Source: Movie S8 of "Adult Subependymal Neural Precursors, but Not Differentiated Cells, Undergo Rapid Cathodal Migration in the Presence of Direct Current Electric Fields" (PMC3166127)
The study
The authors grow neural precursors from the subependyma of adult CD1 mouse forebrain as neurospheres, plate them on Matrigel, apply a direct current electric field, and track single cells by time-lapse imaging.

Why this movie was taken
A field could redistribute charged molecules in the medium into a chemical gradient, so here fresh medium is pumped continuously (0.83 mL/min) through a microfluidic channel against the field direction. Cells were plated for 17 h with EGF, bFGF and heparin to keep them undifferentiated. Transmitted-light greyscale, no fluorescent marker; single panel. In the last frame, labels show the red media flow arrow pointing left, + (anode) at left, − (cathode) at right, and "EF On (200 mV/mm)"; the caption says 250 mV/mm. The first frame has no labels. Images were taken one per minute; the caption gives 2.5–8 h of field and 1 s of video = 15 min. No clock or scale bar is seen in these frames.

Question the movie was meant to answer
How do the cells behave in the field while medium is continuously replaced, and does any movement have a direction relative to field or flow?

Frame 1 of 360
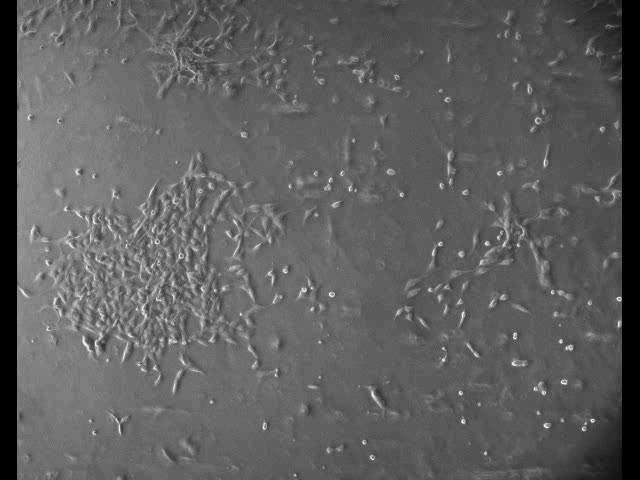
The system is a culture of adult mouse forebrain precursors that have crawled out of plated neurospheres onto Matrigel, whose laminin-rich matrix gives integrins something to grip. EGF and bFGF keep the cells undifferentiated and can also promote motility. Such cells normally move by extending actin-driven protrusions, adhering, and pulling the cell body along; without a cue, their headings should be largely unbiased.

A field could steer them directly, by redistributing charged membrane receptors or altering ion fluxes, or indirectly, by building a gradient of charged factors in the medium. Continuous perfusion should disrupt such a gradient. It runs from cathode to anode, so passive drag would carry cells toward the anode, whereas cathodal movement would have to be active and upstream.

At this point the precursors are attached and spread. One sphere has flattened into a crowded colony with spindle-shaped cells fanning from its margin, while looser groups toward the cathode and beyond the colony send out slender processes. The edge cells point in many directions, with no obvious shared axis. Scattered round, refractile cells are probably poorly attached, dying or dividing. A single frame cannot show migration, and without labels it does not establish whether the field is already on.

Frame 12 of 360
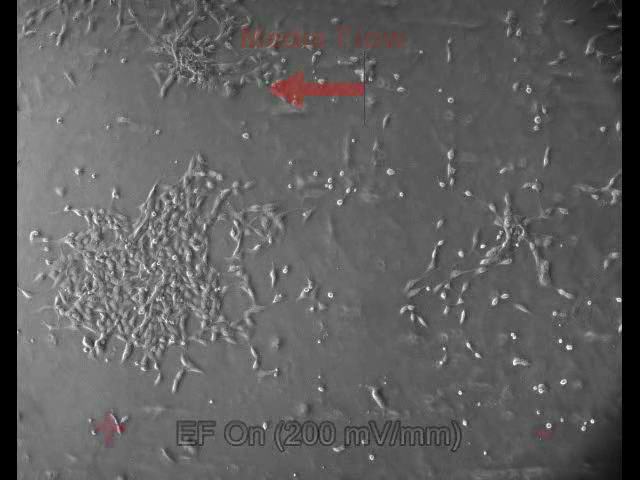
The precursors are in the early minutes of field exposure, remodelling their shape more than travelling. About 5 to 6 minutes have passed, since 1 s of video stands for 15 min and each image is held for several frames. The "EF On" label now indicates that the field is applied, though its fade-in does not time the switch.

The main colony keeps its outline, but several loose cells change form. One spindle-shaped cell beyond the colony's cathodal edge rounds up and shifts slightly toward the cathode. In the cathodal group, a rounded cell stretches out a process. A few other isolated cells creep cathodally by less than a cell length, while most others, round or spread, hold position, so this is not whole-field drift. Nor are attached cells being swept toward the anode by the flow.

This fits actin and adhesions turning over before sustained movement. In other cells, fields can redistribute membrane proteins and bias protrusions within minutes, and that may be starting here, but shifts this small could still be random motility.

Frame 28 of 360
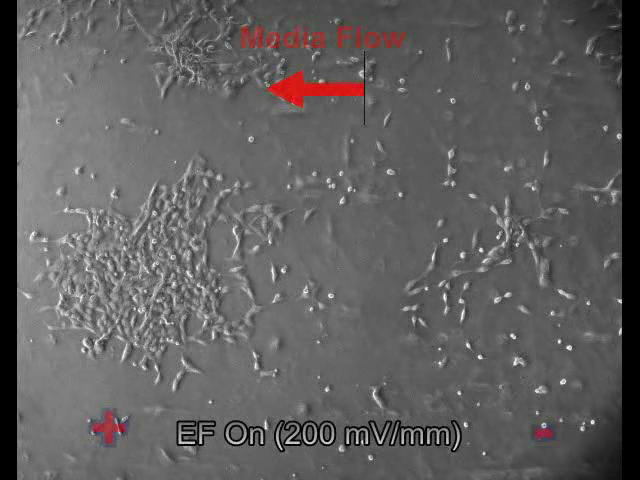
The precursors are still mostly reshaping and adjusting their grip, with only slow, uneven net movement after roughly another 8 minutes of field. At the colony's cathodal margin, a thin process joining a triangular cell to its neighbours parts, leaving the cell separate while its body barely moves. This is probably a strand stretched until its adhesion failed. A small bright body beside that strand is carried past it toward the anode within the same minutes, which shows what the flow does to something unattached. At the anodal margin, a rounded cell flattens and extends toward the colony, which is also cathodal, though contact with neighbours could guide it just as well.

The isolated round cell between the two colonies creeps cathodally by less than its own length, as do a few others, while nearby round cells stay put. That creep runs against the flow, so drag does not explain it and active traction is likely. The colony itself keeps its outline, perhaps because cell-cell contacts hold its members. The cathodal trend hinted at earlier is slightly strengthened, but too few cells move far enough to establish it.

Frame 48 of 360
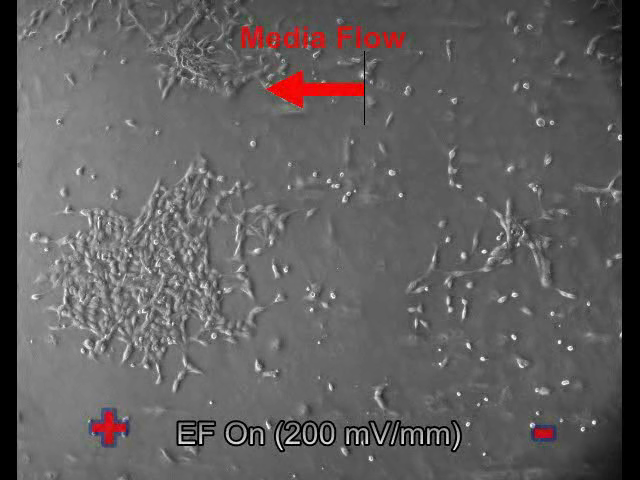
The precursors are now pulling in extended processes and becoming more compact as a shared cathodal creep sets in. Over about 10 minutes, long processes at the main colony's anodal edge shorten, leaving a more rounded cell there. A stretched strand on its cathodal side also withdraws, opening the arc between neighbouring cells. Below the colony, an elongated cell draws into a shorter body. Actomyosin contraction with release of adhesions probably drives this. Because both sides retract, the shape change alone does not show front-rear polarity; it may be general loosening of grip as movement starts.

The net steps remain small, mostly less than a cell length, but they now agree in direction. Over a quarter of the separate bodies gain at least a third of a cell diameter toward the cathode and none loses as much toward the anode, whereas in the first minutes there was little bias. The isolated round cell between the colonies, a spindle cell beside the cathodal group and a few cells at the far anodal side are among them, while several round cells stay fixed. These upstream shifts favour active movement over drag. The response therefore emerges between roughly 14 and 24 minutes, while the colony remains cohesive.

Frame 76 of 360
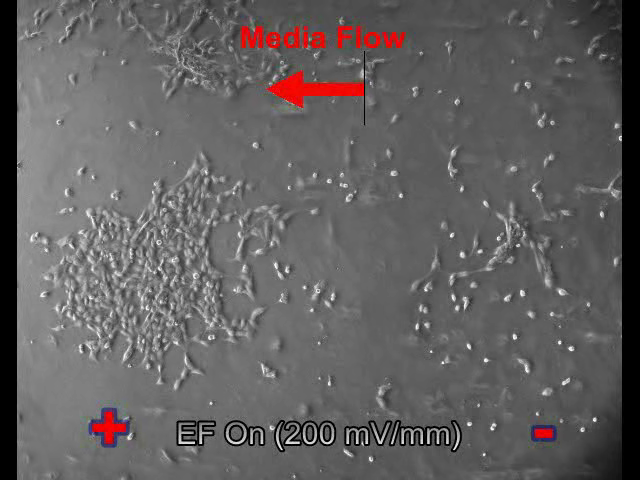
The precursors keep up their slow, now widespread cathodal advance while continuing to reshape. Over about 14 minutes, many separate cells on both sides of the main colony shift toward the cathode, the movers by up to about a cell diameter. They include the isolated round cell above the gap between the colonies and several near the cathodal group. A few round bodies keep their positions, so the culture is not drifting as a whole, and because the shared heading opposes the flow, it needs active traction.

Within the main colony, many elongated cells become shorter and more rounded while its outline largely holds. In the cathodal group, the long strand pointing toward the anode shortens and separates from the cell at its tip, and several nearby spindles become compact. Probably adhesion release and actomyosin contraction free the rears, with the field biasing where new grip forms. The direction holds at much the same pace as before, but crowded cells still seem restrained by their neighbours.

By the root of the colony's lower cathodal arm, one bright, rounded cell has just pinched into two equal bodies, so it is almost certainly dividing. The precursors are thus still cycling in the field, as EGF and bFGF should allow, and some rounding here is mitotic rather than migratory.

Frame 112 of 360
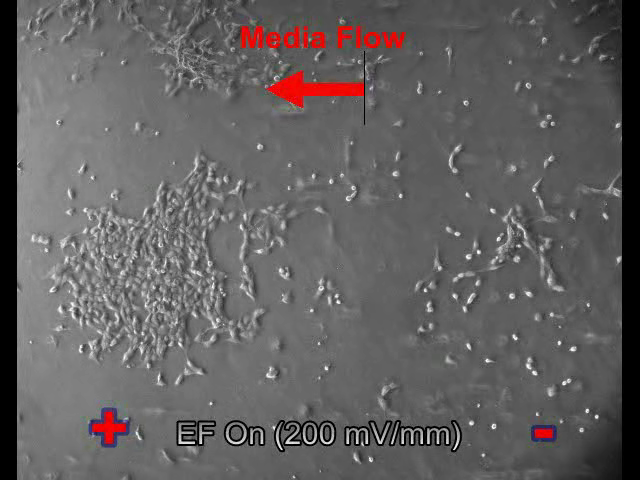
The separate precursors keep creeping toward the cathode, at a pace little changed from before: up to about one cell diameter in another 18 minutes. The round cell between the colonies, a small cell near the anode label and many around the cathodal group continue on the same heading. Persistence over successive intervals argues more strongly against random wandering, and travel against the flow rules out passive drag. A few small round bodies remain fixed, probably dead or firmly stuck.

The two bodies from the dividing cell by the lower cathodal arm lose their bright, rounded look and spread again beside their neighbours, so the division completes and at least part of its product regains its grip.

Below the main colony, the triangular cell compacts while shifting cathodally, consistent with actomyosin pulling up a loosened rear. In the colony's cathodal fringe, the cells instead form a narrow chain across the field axis, and a fine process now spans to the cells above. The colony stays cohesive; its anodal margin moves inward by less than a cell diameter, probably because neighbours compete with the field's cue. Continued movement during perfusion makes a bulk chemical gradient less likely, though factors bound to Matrigel could persist.

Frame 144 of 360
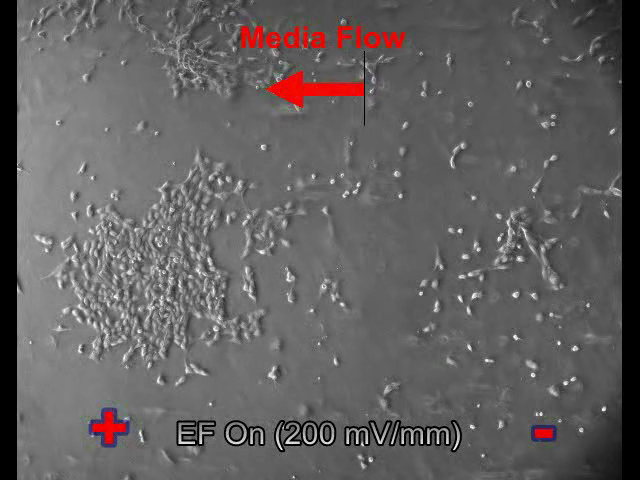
The precursors in the main colony are now joining the slow cathodal advance, while some of their links to neighbours give way. Over about 16 minutes the colony's anodal margin draws in a little, and much of its cathodal face edges forward by a similar small amount, so the sheet is shifting more than simply contracting. Individual bodies inside it look more distinct, probably because contacts are loosening. This softens the earlier view that crowding holds the colony back.

In the cathodal fringe, the narrow chain parts about midway through the interval. Its lower cells become a separate cluster, while the upper cells stay connected with their neighbours. Unequal traction probably pulled apart a weak junction, since the fragments do not wash toward the anode.

Separate cells, including the round one between the colonies and the pair at the far anodal side, again gain about half a cell diameter upstream, while several small round bodies remain fixed. That steady pace supports persistent, field-biased crawling, but cannot identify the sensor.

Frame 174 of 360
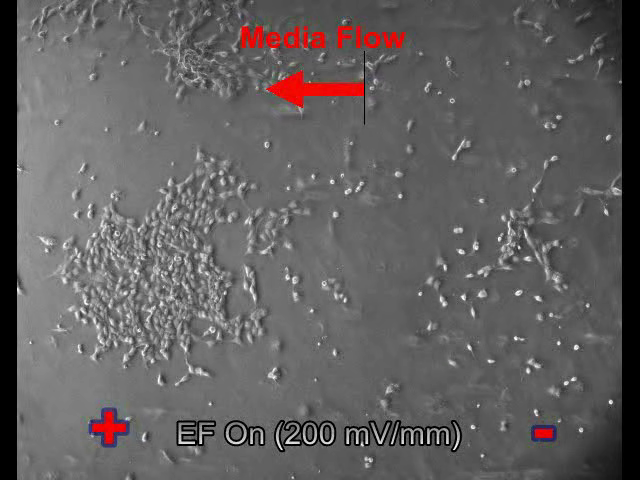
The precursors keep up the same slow cathodal advance while more of them let go of their neighbours. In about 15 minutes the round cell between the colonies and several cells around the cathodal group gain up to about a cell diameter upstream, the far anodal pair less, while the small round bodies between the colonies stay put. The heading has now persisted for about an hour, which suggests a stable front-rear bias.

Beyond the main colony's cathodal side, a long, thin cell retracts into a compact round one lying slightly toward the cathode, and the chain beside it divides into separate bodies. In the cathodal group, the strand on its anodal side also resolves into distinct cells. Rear release and actomyosin contraction probably outpace cell-cell adhesion. Separation is not universal, though: a spindle cell above the group now seems joined to it by a chain.

Within the main colony, spaces widen around a bright round cell near the lower cathodal arm, and the cathodal face moves only slightly. That cell has stayed rounded throughout the interval and may be preparing to divide. Loosening therefore still exceeds collective displacement.

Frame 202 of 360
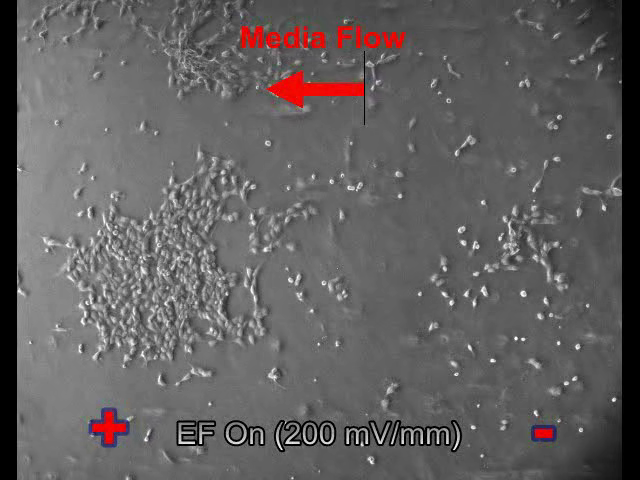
The precursors are keeping their cathodal bias while breaking and remaking contacts, so the culture is rearranging rather than steadily dispersing. Over about 14 minutes, the spindle cell above the gap before the cathodal group and the tip of the upper cathodal fringe advance by up to about a cell diameter. The round cell between the colonies and the far anodal pair gain less, so speed varies even though the heading persists.

Near the lower cathodal arm, the bright round cell splits from one image to the next into two bodies that stay side by side, almost certainly a second division.

Below the main colony, the tether to the triangular cell thins and is lost without the cell moving far, probably because contraction overcame its adhesion. At the anodal margin, however, the star-shaped cell elongates to reach the colony, and the narrow cathodal chain lengthens until it nearly bridges the fringe above and the arm below. This tempers the earlier idea that release is simply outpacing adhesion: probing protrusions are also finding neighbours. The colony's anodal edge draws in slightly and its cathodal face barely moves, so crowded cells still advance less than the fastest separate ones.

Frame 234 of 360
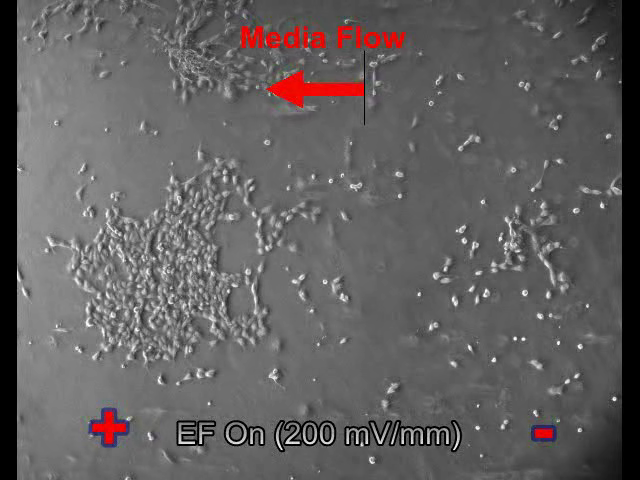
The main colony is being stretched and rearranged as its cells keep crawling toward the cathode at unequal speeds. Over about 16 minutes its anodal margin draws in, while the cathodal fringe shifts outward by up to about half a cell diameter and the bay behind it widens, leaving a small pair of cells standing apart inside. Narrow clefts also open within the upper colony. Probably the less crowded leaders pull harder than their neighbours can follow, straining cell-cell contacts.

Contacts still form or persist: the upper arm strings out into a chain toward the fringe, and the colony extends a lobe that nearly meets the narrow cathodal chain, whose top cell rounds up. Below the colony, the spindle cell withdraws its trailing anodal process and compacts, consistent with rear release.

Several separate spread cells beyond the fringe also gain ground upstream. The round cell between the colonies and the far anodal pair, however, essentially stall, so the bias does not guarantee continuous movement.

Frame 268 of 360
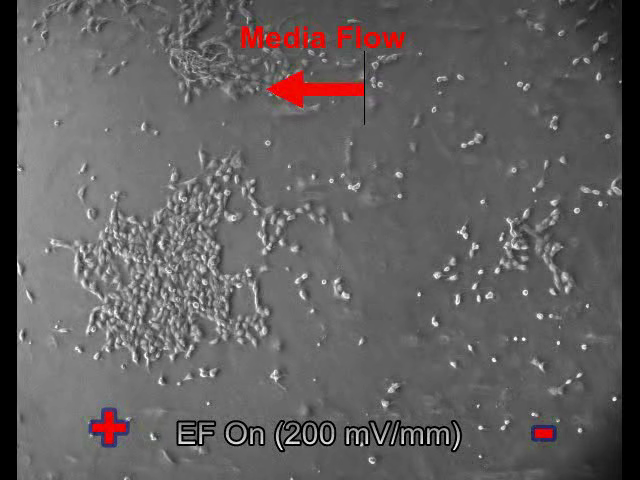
The main colony's cells are creeping toward the cathode faster than all of their anodal neighbours can follow, so the sheet is opening from within. Over about 17 minutes a cleft inside the anodal side widens gradually into an elongated gap, leaving a thin rim of cells still linked to the mass and to the star-shaped cell. The rim itself shifts slightly cathodally, so it is trailing rather than migrating the other way. Probably traction exceeds what weak junctions can carry, while the surviving links tow or hold the stragglers.

Elsewhere contacts are gained as well as lost. The lobe on the cathodal side reaches the narrow chain, closing off a small cell-free space, whereas cells in the fringe beyond become more distinct and one stands free. The rounded cell at the top of the chain pinches into two bodies that stay together, almost certainly a division, so part of the local crowding comes from proliferation rather than migration.

Speeds remain uneven: one separate cell below the gap between the colonies gains roughly two cell diameters upstream, while the round cell above it stays stalled. Crawling against the flow therefore continues, most easily where neighbours are few.

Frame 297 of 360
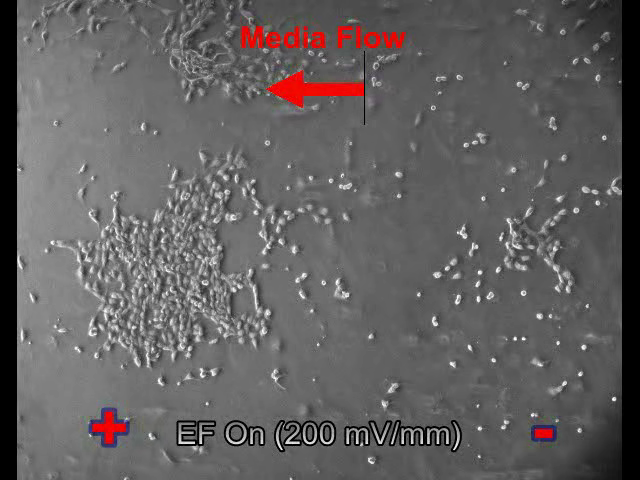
The main colony's cells are straining their contacts more than they advance, so the sheet keeps opening inside a nearly unchanged outline. Over about 15 minutes its cathodal face gains little and the star-shaped anodal cell stays put. Narrow clefts become clearer between rows of elongated cells, and below the lower cathodal arm a notch widens beside a drawn-out strand of cells. Unequal traction probably stretches these links faster than they break. The anodal rim stays attached and its gap seems crossed by elongated cells, so it is not clearly detaching.

The bridge between lobe and narrow chain persists, showing that some junctions carry load.

Among separate cells, the faster one below the gap rounds up about a cell diameter further upstream, and the far anodal pair resumes a small cathodal shift. A compact, bright cluster above the gap moves the other way: it edges anodally, then slips most of a cell diameter within a couple of minutes, leaving a tiny body behind. Its neighbours stay put, so there is no general drift, but a weakly held cluster giving way to the flow is more likely than crawling or retraction for so sudden a step. The bias remains statistical, not obligatory.

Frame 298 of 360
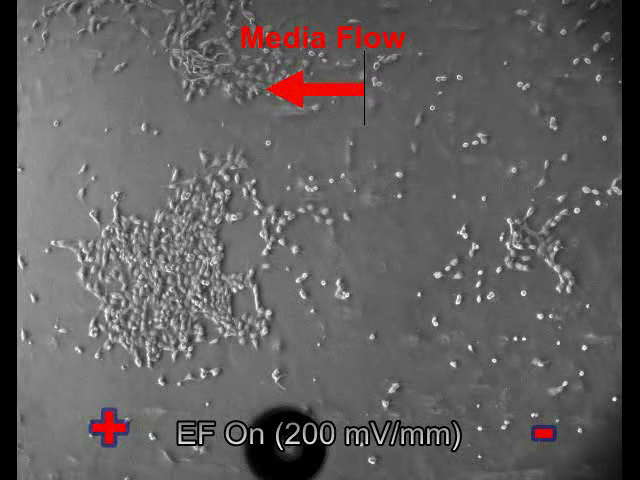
The attached precursors hold their grip through one or two minutes of disturbed perfusion, the step between two successive images. The colony outline, the lobe-to-chain bridge and the star-shaped cell are unchanged, as expected for cells that mostly crawl less than a cell diameter in a quarter of an hour. A large, dark-rimmed round body, almost certainly an air bubble brought in by or released from the pumped medium, now sits below the colony. It hides the cells there, and because air insulates, it could briefly distort local current and shear.

The bright cluster above the gap leaves its site, and a similar one appears about four cell diameters downstream, toward the anode, while its close neighbours and the tiny body it left behind stay put. If it is the same cluster, that jump is too fast for crawling: flow, perhaps surging with the bubble, probably moved weakly attached cells. This strengthens drag as the cause of the cluster's anodal slip a few minutes before. Flow can evidently shift loose cells anodally, which makes the steady upstream movement of the others more convincingly active.

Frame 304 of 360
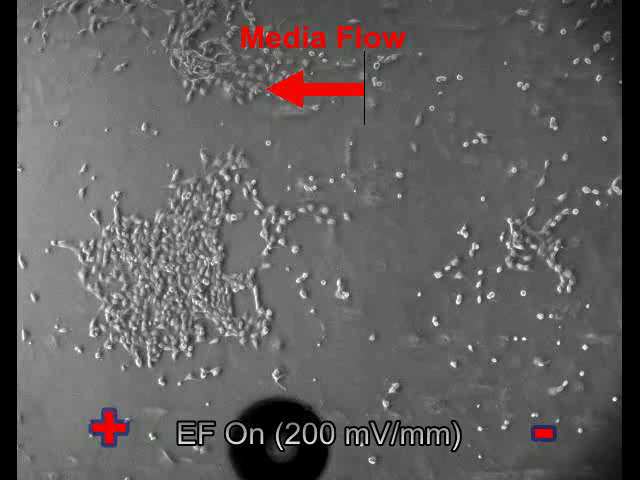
The attached precursors hold position through about three minutes, too short for cells crawling this slowly to travel far. The colony outline, its internal clefts, the lobe-to-chain bridge and the spindle cells below the colony are essentially unchanged, so their adhesions withstand whatever the disturbed perfusion is doing.

The air bubble enlarges by roughly a quarter in diameter while staying below the colony. Its upstream edge hardly moves and it expands mainly toward the anode. It is therefore probably stuck to a channel surface and gaining gas from the medium or merging with smaller bubbles. It now covers more of the substrate, and cells there could be dried or torn loose by the air-liquid interface, though they cannot be seen.

Nearby current and shear are probably uneven now, but neighbouring cells neither retract nor turn. That says little yet, since reorientation could take longer than this interval.

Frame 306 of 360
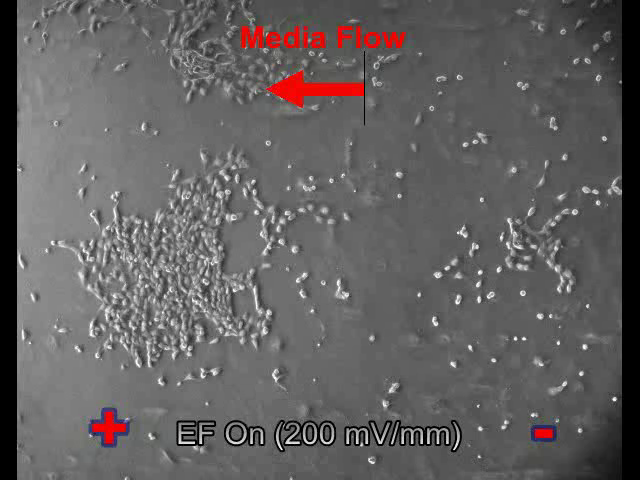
The attached precursors keep their grip as the bubble leaves, so the disturbance ends without visibly displacing them. The bubble still covers the substrate in one image and is gone in the next, a minute or so later. After growing until then, it is more likely to have been dislodged by the flow than to have dissolved, so its hold on the channel surface was only temporary.

The triangular cell beside it keeps its body position and trailing process, and the small cells on its anodal side remain. Either their adhesions resisted the moving air-liquid interface or the bubble passed above them; its path is not seen. The uncovered substrate looks sparsely populated, but these frames alone cannot show whether cells were lost there.

The colony, its clefts and the lobe-to-chain bridge are unchanged, as expected over so short a time. Local current and shear have probably become more even again, so any later change in heading would be easier to interpret.

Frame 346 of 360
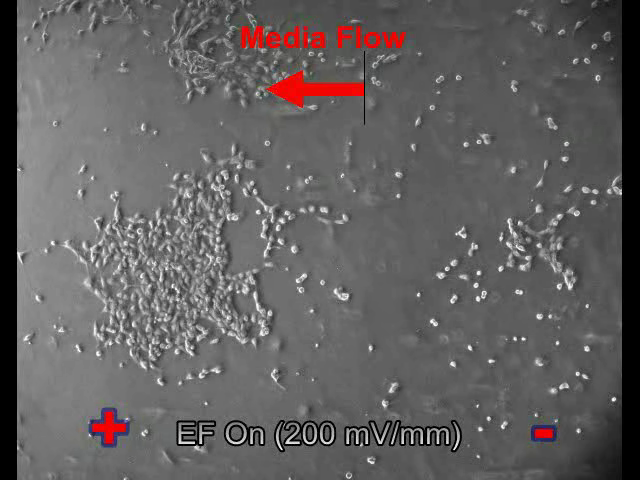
The main colony's cells are loosening and creeping unevenly toward the cathode, while many separate cells pause. Over about 20 minutes the anodal rim draws inward and narrows, in places to a single strand of elongated cells. Inside, cell bodies look shorter and more distinct, and the enclosed space by the lower cathodal arm shrinks as cells crowd toward the arm's shortening strand. The outer cathodal face gains little, so this is again internal rearrangement, probably from contraction and weakening contacts.

At the far anodal side, the rim's trailing tip draws away from the small round body it had touched, leaving a thin strand between them. A nearby spindle cell becomes triangular and points a short process toward the colony without reaching it; that heading is cathodal, but neighbour-seeking could explain it as well as the field. Two small cells below it advance by about half a diameter.

The round cell between the colonies and many around the cathodal group hold position, and a few slip slightly anodally. The bias has therefore weakened sharply among separate cells, after declining more gently earlier, perhaps from fatigue, adhesion or altered current or flow after the bubble; these frames cannot distinguish them.

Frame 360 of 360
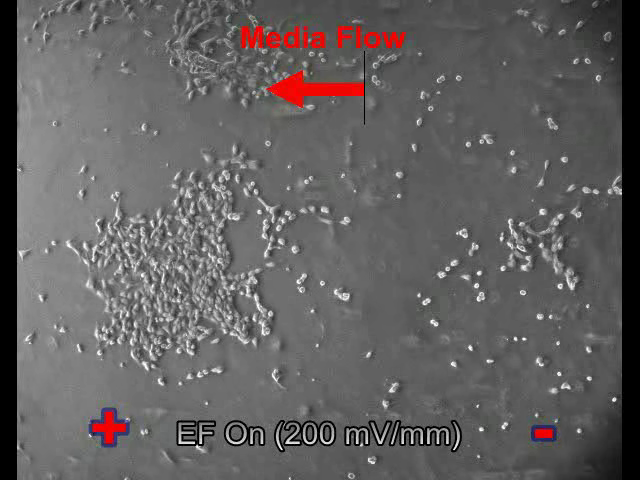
The precursors end the movie in two states: well-attached cells still creep toward the cathode, while a few weakly held ones are carried off by the flow. Within the last 7 minutes, a pair at the anodal edge of the cathodal group, a round cell above that group and another body beside it jump about 2 to 7 cell diameters toward the anode, while close neighbours stay put. The pair slides slowly before its main leap, then lies near another small body, suggesting that it peels loose, tumbles and catches again. Drag is thus a likelier cause than fatigue or retraction for some of the recent anodal slips.

At the far anodal side, the rim's trailing tip lets go of the small round body behind it and retracts toward the cathode, a visible rear release. The triangular cell beyond it lengthens its cathodal process instead, still without reaching a neighbour. A few neighbours also advance by about half a diameter. The colony changes little in this short time.

Upstream movement therefore needs grip and active traction. Its persistence under perfusion favours direct field sensing over a bulk gradient, though without a field-off control here this remains an inference.

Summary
Adult neural precursors grip Matrigel, turn over adhesions and pull themselves along. In the field, this crawling becomes biased toward the cathode, against the flow. The movie spans about three hours (two frames per minute). In the first 14 minutes cells mainly reshape, with little shared direction. Between about 14 and 24 minutes (frames 28–48) the separate cells begin to shift cathodally together, and spindle shapes widely give way to compact bodies by about 38 minutes. From about 55 to 100 minutes, the advance continues and the colonies join it. The main colony's anodal margin ends about five cell diameters nearer the cathode. Its compact cathodal face gains less, while the fringe beyond spreads further into chains and single cells. At least three precursors by the colony's cathodal side round up and divide (about 37, 88 and 130 minutes), so the culture still proliferates.

From about 115 to 150 minutes, clefts and a trailing rim open inside the colony, probably through unequal traction, while other contacts form. Some separate cells stall. An air bubble disturbs perfusion at about 149–153 minutes without visibly moving attached cells nearby; afterwards the separate cells nearly stop. Around the bubble's arrival and again in the last 7 minutes, a few cells jump toward the anode, probably weakly attached and dragged by flow.

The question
Largely yes. Under continuous perfusion, many precursors move cathodally and upstream, slowly and unevenly. Frames 1, 76 and 202 show it best: the cell just beyond the tip of the colony's cathodal fringe gains roughly four cell diameters, while nearby round bodies stay fixed, ruling out whole-field drift. Passive drag cannot explain upstream travel; the anodal jumps (frames 298, 360) show what drag does.

This weakens the bulk-gradient explanation, but Matrigel-bound factors could persist. Here cathode and upstream coincide, and some other cells do migrate against shear (PMC13741953). The paper's companion movies make that an unlikely explanation: with a field and no flow shown, a colony also moves steadily cathodally (Movie S1); it turns back when the polarity is reversed (S5); and with no field it shows almost no net shift (S2). A flow-only control is still missing, so the field is well supported as the cue, while how cells sense it remains an inference.

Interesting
1. Precursors become compact before most of their travel (frames 1–76). Contractility may rise and adhesion fall, easing movement. The colony in Movie S1 compacts too, with no flow shown, so shear is probably not required; medium change or the field itself could do it. The shape change is clear, its cause is not, and a few of the rounded cells are dividing. Test flow-only, field-only and combined conditions, with Rho-kinase inhibition.

2. The main colony's rear gains more ground (about five cell diameters) than its compact front (about one and a half by frame 297), while fringe cells run ahead. Rear cells may be responding to the field while crowded by those ahead, or the sheet may simply be contracting. I am moderately sure of the pattern. Track individual cells with sparse nuclear labelling, map traction, and block cadherins.

3. The response fades. Separate cells are fastest at about 14–24 minutes, slow gradually after about 75 minutes and almost stop after the bubble; the cell beyond the fringe already stalls from about 100 minutes, so the bubble did not cause that. Adaptation, stress, firmer adhesion, drag or approaching division are possible. I am confident of the slowing, less of its cause. Reverse the field late, with viability and cell-cycle reporters, to see whether stalled cells still respond.

